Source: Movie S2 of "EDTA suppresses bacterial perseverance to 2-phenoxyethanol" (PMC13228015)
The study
The authors follow single cells of Staphylococcus ureilyticus KMC153, a possible cosmetic contaminant, in a flow microdevice to see how they respond to the preservative 2-phenoxyethanol (PE), with or without the chelator EDTA, in nutrient broth.

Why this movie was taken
It is the representative movie of the combined treatment, 1.0% PE + 0.14% EDTA in Soybean-Casein Digest broth; a separate movie shows 1.2% PE alone. Cells taken from agar plates are held between a semi-permeable cellulose membrane and a coverslip patterned with cell-trapping microchambers, while medium flows at 25 µL/min. Single panel: bright field (grey) merged with propidium iodide fluorescence (red), which marks dead cells; the authors also count lysis as death and score a division by a sudden popping event. Images were taken about every 5 min; the printed clock runs from 00 h 30 min to 18 h 45 min, probably time since flow started. 100× magnification; scale bar 10 µm. Which outlined circles form the chamber is not labelled.

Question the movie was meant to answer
Under PE with EDTA, do individual cells divide, stay intact or die, and when?

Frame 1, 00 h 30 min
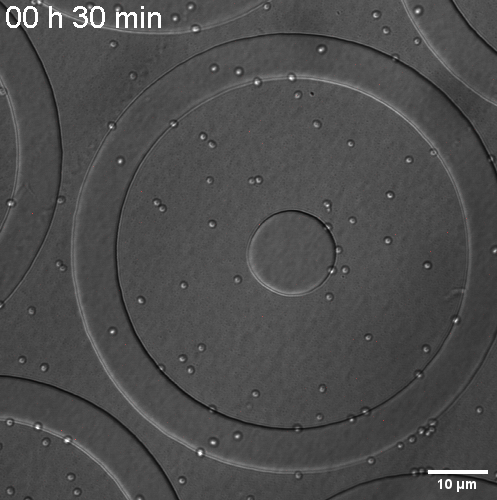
The system is a scattered population of *Staphylococcus ureilyticus*, Gram-positive cocci about 1 µm across, each enclosed by a thick wall of peptidoglycan and teichoic acids around a single membrane. In well-studied staphylococci, a growing cell builds a septum across its middle, then the daughters pop apart within milliseconds as the wall cracks at the septal edge. Held under the cellulose membrane, these cells receive nutrients and both agents from the flowing broth, so each can be followed in place.

PE is known mainly as a membrane-active agent that raises permeability and dissipates ion gradients. EDTA removes divalent cations such as Mg²⁺, which bind teichoic acids and help stabilise the envelope, so it may make PE's damage harder to withstand. The nutrients permit growth, so the test is whether cells divide, merely persist, or die.

At 30 min the cells still look structurally intact: nearly all are compact, refractile spheres, mostly single, with a few touching pairs and a small cluster along one ring edge. No cell body carries clear propidium iodide signal (the tiny specks are probably noise), so membranes still exclude the dye. That does not show they are metabolically active or able to divide, and one frame cannot tell a recently divided pair from two cells that settled together.

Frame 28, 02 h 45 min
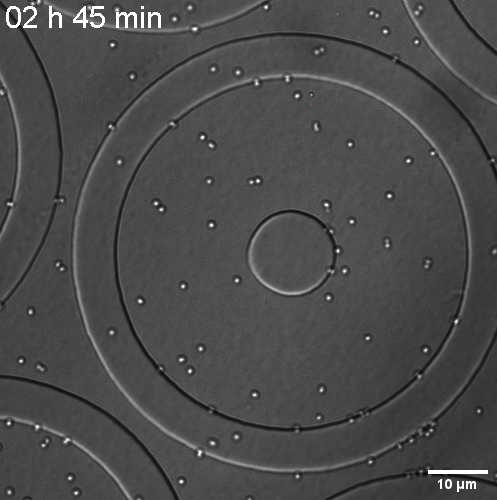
A minority of the staphylococci, roughly ten in view, divide once despite PE and EDTA, while most stay single. A coccus in the broad zone inside the inner ring is single at 50 min but a tight doublet by 1 h 15 min, and a cell on the inner ring edge follows only by about 2 h 20 min. Each pair replaces one cell in place, which favours division over two cells settling together.

The early doublets remain two small cells to 2 h 45 min, with no second round or obvious regrowth. Probably many of these cells had already built much of their septum on the agar plate, so splitting needed mainly wall hydrolysis and turgor rather than new growth. Slow, PE-inhibited growth is the alternative, and further divisions would support it.

No cell body shows clear propidium iodide and none has visibly lysed, so PE has not yet made membranes detectably dye-permeable. The cells' brighter centres probably reflect a focus shift, since the ring edges change too.

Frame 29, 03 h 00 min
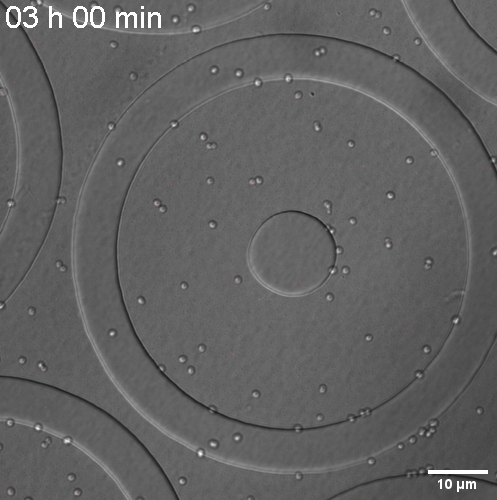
Nearly all the staphylococci in the inner zone and between the chambers carry a faint propidium iodide signal for the first time, and they gain it together in a single step. Propidium iodide brightens on binding nucleic acid after crossing a damaged membrane, but damaged cells should not all begin leaking in the same 15 minutes. Illumination and focus change across the same gap, so this shared onset probably reflects altered imaging, or dye newly reaching the cells, rather than membrane failure.

One cell does stand apart: a member of the pair left of the small central circle already has roughly four times the typical signal, while its partner is like the rest. That is the best candidate for early leakage, plausibly from PE disordering the lipid bilayer while EDTA strips stabilising cations, and later brightening must confirm it. Its round outline shows that the peptidoglycan wall still holds its shape.

Most cells remain single and intact. One slightly elongated cell in the upper left of the inner zone now resolves as a doublet, probably a late division, though sharper focus could also reveal an existing pair.

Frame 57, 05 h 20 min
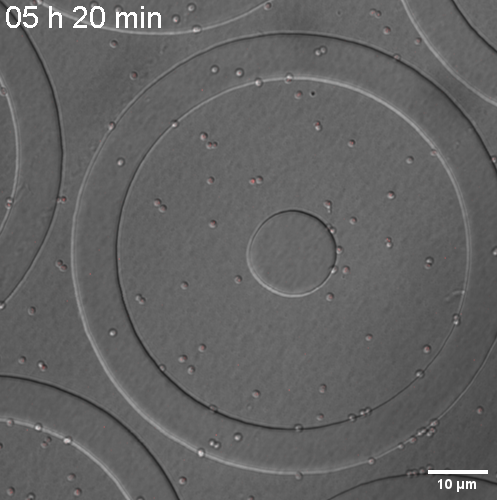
The faint propidium iodide signal has strengthened three- to fourfold since 3 h, and it has done so at nearly the same pace in almost all staphylococci of the inner zone and between the chambers. Such uniform rise suggests slow dye entry or binding shared by the population, or drifting imaging conditions, more than cells failing one by one, so it does not establish death. The distinct member of the pair left of the small central circle stays at three to four times the typical level, which supports real leakage there. Stained cells remain round with no obvious lysis, so the peptidoglycan wall still holds their contents.

A few cells still divide. A coccus in the lower annulus becomes a doublet by about 3 h 30 min, one on the neighbouring left ring by 3 h 40 min, one at the inner zone's left side by 4 h 10 min and one on the inner ring's right edge by 5 h 15 min; another in the cluster on the outer ring splits near 3 h 25 min. Daughters carry the same weak signal as undivided cells, so that level of staining does not mark cells that failed to divide.

Cells in the annulus between the two large rings mostly remain unstained. Chamber geometry may slow delivery of PE, EDTA or the dye there, though a different focal depth could also weaken their signal.

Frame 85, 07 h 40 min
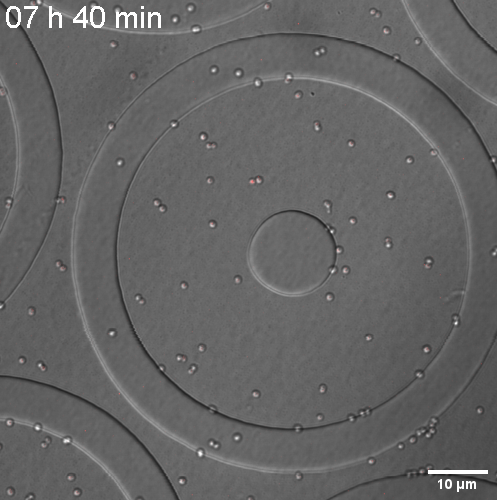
Three more staphylococci divide, so some cells still have enough wall integrity, and probably turgor, to split after hours in PE and EDTA. Two neighbouring single cocci at the lower left of the inner zone become tight doublets by about 5 h 40 min and 5 h 50 min, and a cell in the cluster on the outer ring separates by about 6 h 05 min. Their late splitting fits either slow septum completion or delayed wall hydrolysis. Most other cells remain single or paired, with no regrowth into clusters.

The two inner-zone cells carried faint propidium iodide signal like most of their neighbours when they split, which again shows that staining this weak does not establish death. The shared faint signal peaks near 5 h 45 min and then eases slightly across the population, as expected if focus or imaging sets part of it.

The stained member of the pair left of the small central circle does the opposite: its signal keeps rising while the others fade, which makes it the clearest case of leakage. Its partner stays close to the population's level. Neither has visibly lysed, nor has any other cell, so the peptidoglycan walls remain intact.

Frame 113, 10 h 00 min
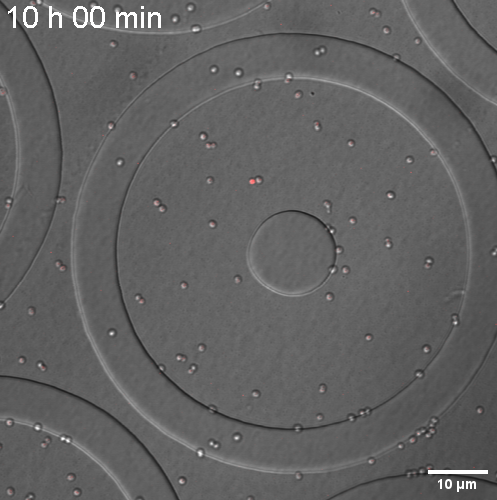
One staphylococcus is now clearly losing its membrane barrier. The stained member of the pair left of the small central circle doubles its propidium iodide signal between about 8 h and 9 h 15 min, then climbs more slowly to roughly eight times the typical cell by 10 h, so dye is reaching more of its nucleic acid. A rise spread over an hour or more fits a leak that widens as PE disorders the bilayer, probably aided by EDTA, rather than sudden rupture. The cell has not lysed, and its partner's signal has risen only as much as the population's.

Division has not stopped elsewhere. A two-lobed coccus on the neighbouring lower-left ring pops into a distinct doublet between 7 h 55 min and 8 h, and an elongated one at the top of the inner ring does so between 8 h 30 min and 8 h 35 min. These late, isolated and abrupt divisions without a visible second round again fit cells slowly finishing an existing septum, though slow growth remains possible.

Most other cells stay intact and undivided. Their faint dye signal rises together after 8 h, which again points to a shared cause and does not establish death.

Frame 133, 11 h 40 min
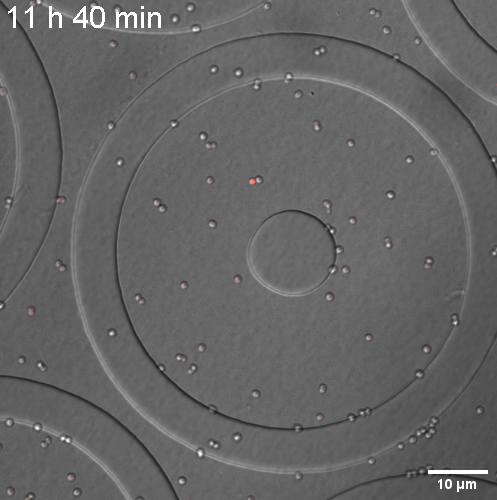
The staphylococci are now in near-complete stasis: over these 100 minutes I can make out no new division and no lysis, and singles and doublets keep their size and position. With nutrients still flowing, existing pairs neither enlarge visibly nor start a second round. That fits growth arrest under PE and EDTA, with the few late divisions using up septa that were already under way, though so few divided before that a short gap could be chance.

The one clearly permeabilised cell, left of the small central circle, stays strongly stained with propidium iodide without a further clear rise, so its membrane barrier has not recovered. It remains a compact sphere, so its wall is probably still largely intact, and its touching partner still shows only weak signal.

Elsewhere the faint dye signal rises and falls between neighbouring time points without accumulating. These cells are therefore best scored as intact and undivided; whether they are dormant, or dead without taking up much dye, cannot be told here.

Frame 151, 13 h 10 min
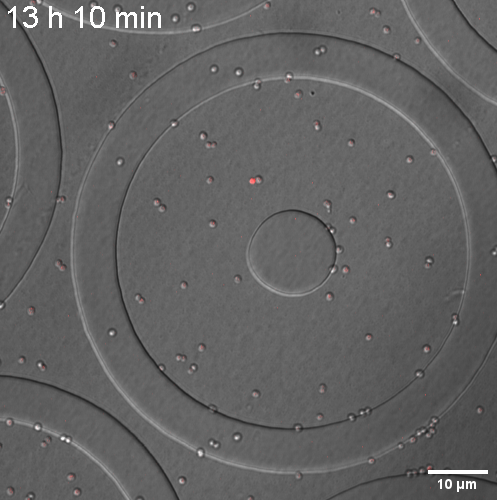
A second staphylococcus begins to lose its membrane barrier. The cell at the end of the short row on the edge of the lower-right neighbouring chamber, partly hidden by the scale bar, roughly triples its propidium iodide signal from about 12 h 15 min to 13 h 10 min, after hours at the population's level. That is a delayed and gradual rise like the first cell's, so membrane failure seems to reach individual cells at very different times.

Nearly all other stained cells also step up by about a third between 12 h 15 min and 13 h, including the faint ones in the annulus. A change this synchronous is probably partly optical. The single just beside the lower right of the small central circle gains somewhat more than that, so slow PE-driven leakage is plausible there, but it is still far weaker than in the permeabilised cells and I would not score it as dead.

I see no new division and no lysis over these 90 minutes. The last clear split was near 8 h 35 min, so about four and a half hours have passed without one while nutrients keep flowing, which favours late completion of existing septa over slow continuing growth. The first permeabilised cell stays strongly stained and round, and its partner only weakly stained.

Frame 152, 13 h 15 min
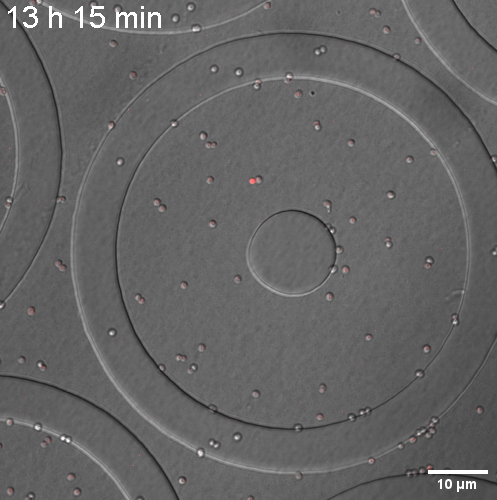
The staphylococci did not visibly change over these five minutes: no cell divides, lyses or leaves its place, so growth arrest continues despite the flowing nutrients. One interval this short adds little to the preceding hours of stasis.

The lower cell of the pair at the right of the inner zone shows slightly stronger propidium iodide signal, while its partner stays nearly unstained. That rise is no larger than the usual flicker, so it does not yet show a widening leak. The two singles beside and below the small central circle keep their recent weak signal without clearly gaining more, so slow permeabilisation there remains only a possibility.

The first permeabilised cell stays strongly stained and round, and the second, at the end of the row on the lower-right neighbouring chamber, keeps the signal it has just gained, consistent with lasting membrane defects inside walls that still hold their shape.

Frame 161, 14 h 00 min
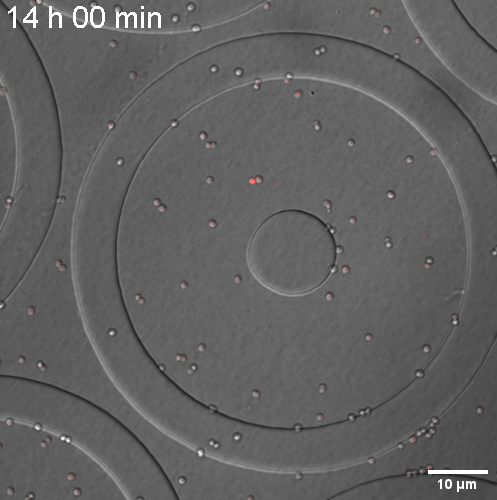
The staphylococci stay arrested for another 45 minutes: no cell visibly divides, lyses or regrows, and singles and doublets keep their places. That extends the gap since the last clear split to nearly five and a half hours under flowing nutrients, again favouring a used-up stock of unfinished septa over slow continuing growth.

Membrane leakage does not clearly spread to new cells. The lower cell of the pair at the right of the inner zone gains no lasting propidium iodide signal. The single beside the lower right of the small central circle keeps its gain at nearly twice the typical level, so a small lasting leak there is possible, though it is still weak.

The first permeabilised cell stays strongly stained and round, perhaps because most of its accessible nucleic acid is already bound, while its touching partner still stains only weakly. The second, at the end of the row on the lower-right neighbouring chamber, holds about three times the typical signal. The contrast between touching cells suggests that membrane failure depends on each cell's own state, since both neighbours should experience nearly the same PE and EDTA.

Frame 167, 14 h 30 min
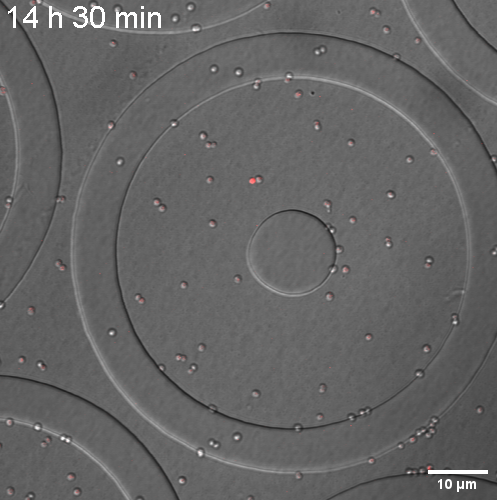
The staphylococci are nearly unchanged over these 30 minutes, with one possible exception. In the short row on the edge of the lower-right neighbouring chamber, the end away from the leaking cell rearranges abruptly between 14 h 05 min and 14 h 10 min: one body suddenly turns bright and refractile and stays so. This may be daughters popping apart, because earlier splits also often left one refractile and one dim member, but these cells already overlapped, so a shift in depth is equally possible.

Elsewhere no cell divides, regrows or lyses, almost six hours after the last clear split, in flowing nutrient broth. The combined treatment is holding the population in arrest without breaking its walls. An exhausted stock of unfinished septa would explain this, but so would a loss of the energy or wall hydrolysis needed to split, so stasis alone does not settle which.

The two permeabilised cells keep their propidium iodide signal without a clear rise: the one left of the small central circle is strongly stained beside a weakly stained partner, and the one at the end of the row is weaker. A slight gain in the single just inside the top of the inner ring is no more than flicker.

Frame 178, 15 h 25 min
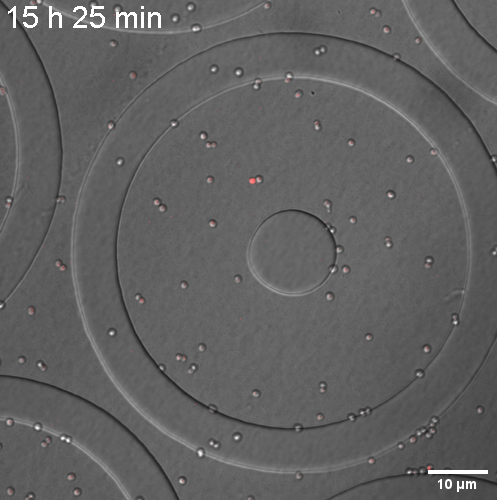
One staphylococcus clearly divides, a little over six hours after the previous clear split. The coccus low in the inner zone is still a single, slightly elongated cell at 14 h 40 min, but a distinct doublet by 14 h 50 min, and it stays one to 15 h 25 min. Such an abrupt change in place fits the popping of daughters known from other staphylococci: the septum is probably already built, wall hydrolases slowly weaken its outer edge, and stress in the wall then cracks it.

The stock of unfinished septa was therefore not exhausted, nor the ability to split lost, in every cell. The split need not mean active growth, because it may require little beyond residual hydrolase activity and turgor; the daughters show no clear enlargement.

The other cells remain arrested without lysis. The two permeabilised cells, left of the small central circle and at the end of the row on the lower-right neighbouring chamber, keep their propidium iodide signal, and weak staining elsewhere, including in the new pair, does not clearly grow.

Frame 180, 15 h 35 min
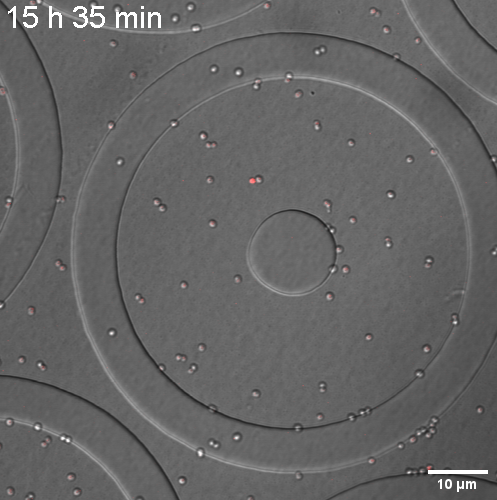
The staphylococci stay arrested over these ten minutes: no further cell divides, lyses or regrows. The new pair low in the inner zone remains a stable doublet with no visible enlargement, supporting a real split over a passing focus effect. The interval is too short to show whether its daughters can grow, or whether that late division was an isolated one.

The clearly permeabilised cell left of the small central circle keeps its strong propidium iodide signal and round outline, while its touching partner stays weakly stained. The second leaking cell, at the end of the short row on the edge of the lower-right neighbouring chamber, holds three to four times the typical signal, a little under half of the first cell's, although the scale bar partly hides it. Its leak began hours after the first cell's and is less complete. The slight rise in the uneven doublet just above the small circle appears only at 15 h 35 min, so it does not yet indicate membrane failure.

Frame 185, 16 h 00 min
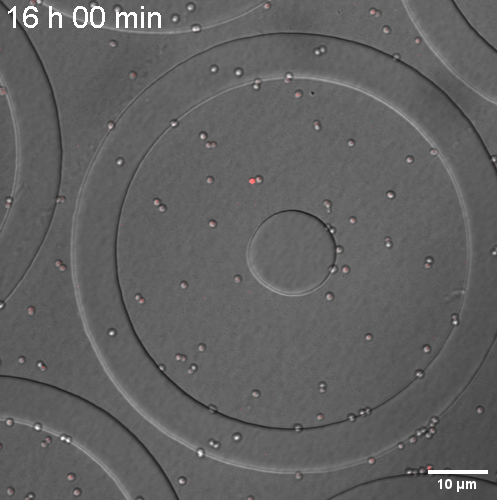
The staphylococci stay arrested for another 25 minutes: I see no new division, lysis or regrowth, and existing singles and doublets hold their places. The pair that split by 14 h 50 min is still two cells without visible enlargement over an hour later. That continues to fit completion of an already built septum rather than a return to growth, although an hour may be too short to reveal very slow growth.

The uneven doublet just above the small central circle does not keep the slight propidium iodide rise seen at 15 h 35 min, so that rise was probably flicker rather than a leak. The second leaking cell, at the end of the row on the lower-right neighbouring chamber, keeps its intermediate signal, so its defect is lasting. The clearly permeabilised cell left of the small circle stays strongly stained and round beside its weakly stained partner, so its membrane barrier has not recovered and its wall has not visibly failed.

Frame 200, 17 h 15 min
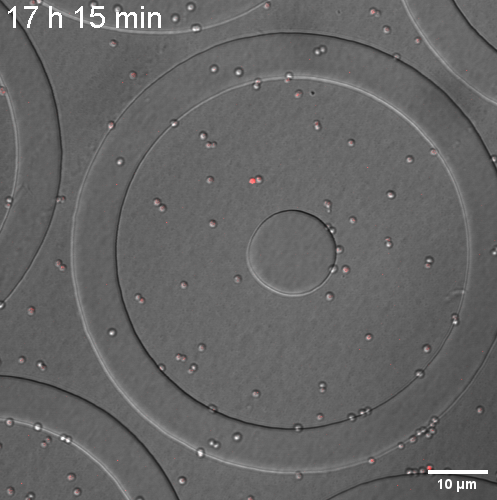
The second leaking staphylococcus, at the end of the row on the lower-right neighbouring chamber, resumes losing its barrier: its propidium iodide signal climbs by about half or more over these 75 minutes, to roughly five times the typical cell. This slow, stepwise rise resembles the first cell's course several hours earlier, so the same kind of leak probably widens late in a few susceptible cells. A single cell low on the outer ring also brightens modestly from about 16 h 35 min and holds the gain, so slow leakage there is possible, but it is still less than twice the typical level.

No other cell clearly follows. The first permeabilised cell remains strongly stained and round, its touching partner only weakly stained.

I see no new division, lysis or regrowth, and singles and doublets hold their places. The pair low in the inner zone that split by 14 h 50 min is still two cells without visible enlargement almost two and a half hours later. Staphylococci growing freely in rich broth typically double in well under that time, so this strengthens the reading that the split completed an existing septum, though very slow growth could still go unnoticed.

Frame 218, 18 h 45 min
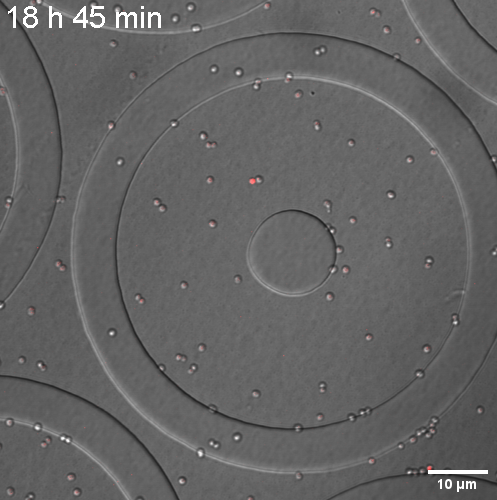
The staphylococci end the movie still arrested: over these last 90 minutes I see no new division, lysis or regrowth. The pair low in the inner zone that split by 14 h 50 min remains two cells without visible enlargement nearly four hours later, again favouring completion of an existing septum over renewed growth.

The second leaking cell, at the end of the row on the lower-right neighbouring chamber, levels off at about 70% of the first cell's propidium iodide signal, so most of its reachable nucleic acid may now be bound. The cell low on the outer ring keeps most of its modest gain on average, at nearly twice the typical level, so a slow leak remains possible there. The first permeabilised cell stays strongly stained and round beside its weakly stained partner.

Over more than 18 hours, then, a minority divided once, two cells became clearly dye-permeable, and none visibly lysed. PE with EDTA probably blocks growth here mainly without gross envelope rupture. In Escherichia coli, PE dissipates the proton gradient and inhibits energy metabolism and nucleic acid synthesis (PMC5082626), which could arrest cells this way. Whether the weakly stained cells could recover would need a switch to preservative-free broth.

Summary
Staphylococci divide by building a septum across the cell, after which wall hydrolysis and turgor pop the daughters apart. Here, cocci under flowing broth with PE and EDTA largely lost the ability to grow, without visibly breaking open. Of about a hundred cells at 00 h 30 min, nearly all round and unstained, just over twenty then divided once in place: roughly ten by 02 h 45 min, about six more by 05 h 20 min, three between 05 h 20 min and 06 h 05 min, one by 08 h 00 min, one by 08 h 35 min and a last clear one by 14 h 50 min. No daughter visibly enlarged or divided again, and pairs kept a spacing of about 1 µm for hours, so these splits probably completed septa already under way.

Membrane failure was rare and slow. One member of a pair left of the small central circle stood out from 03 h, doubled its signal between 08 h and 09 h 15 min and stayed stained and round to the end. A second cell, at the end of a row near the scale bar, began to brighten about 12 h 15 min and reached about 70% of the first cell's signal by the end. No cell visibly lysed.

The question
The movie answers this largely. A minority split once, mostly by 06 h 05 min. Most cells stayed single and intact to 18 h 45 min, and no lysis was seen. Two cells are clearly propidium-iodide positive. Most others carry a weak signal, about an eighth of the first cell's, that appeared in one step across a recording gap at 03 h and rose and fell together, so it partly reflects imaging and does not establish death; the count depends on the threshold. Weakly stained cells may be alive, dormant or dead with little dye entry. The companion movie of 1.2% PE alone gives a comparison: there single cells grew through several rounds (one cell at 02 h became about eight by 12 h), and many later stained brightly. So arrest under a lower PE dose points to EDTA as the growth-blocking addition, though this is one movie each and neither is an untreated control.

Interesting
1. Growth and membrane failure went together. Under PE alone cells grew first and then many became brightly stained; here arrested cells rarely did. Perhaps active wall and membrane synthesis makes cells easier to permeabilise, so arrest protects them. This is a guess from two movies, and display scaling may differ. Plating, or washing out both agents, would show whether arrested cells survive.

2. Touching cells had opposite fates. Beside the strongly stained coccus, its partner stayed at the population's weak level for over 15 hours (03 h 00 min to 18 h 45 min), so susceptibility probably depends on cell state. The contrast is clear but rests on one pair. A membrane-potential dye and many pairs of known ancestry would test this.

3. Cells in the annulus between the large rings stayed nearly unstained, while inner-zone cells held weak signal. Chamber height may alter exposure or dye detection. At least two annulus cells still divided. The pattern is consistent, but its cause is unknown. Focal stacks and a fluorescent tracer in the flow would separate delivery from optics.

4. Separation outlasted visible growth, once by over 14 hours. Wall hydrolases may keep working in arrested cells; very slow septum synthesis is the alternative. I am moderately confident. Pulse-labelling new wall with a fluorescent D-amino acid, and testing hydrolase mutants, would distinguish them.

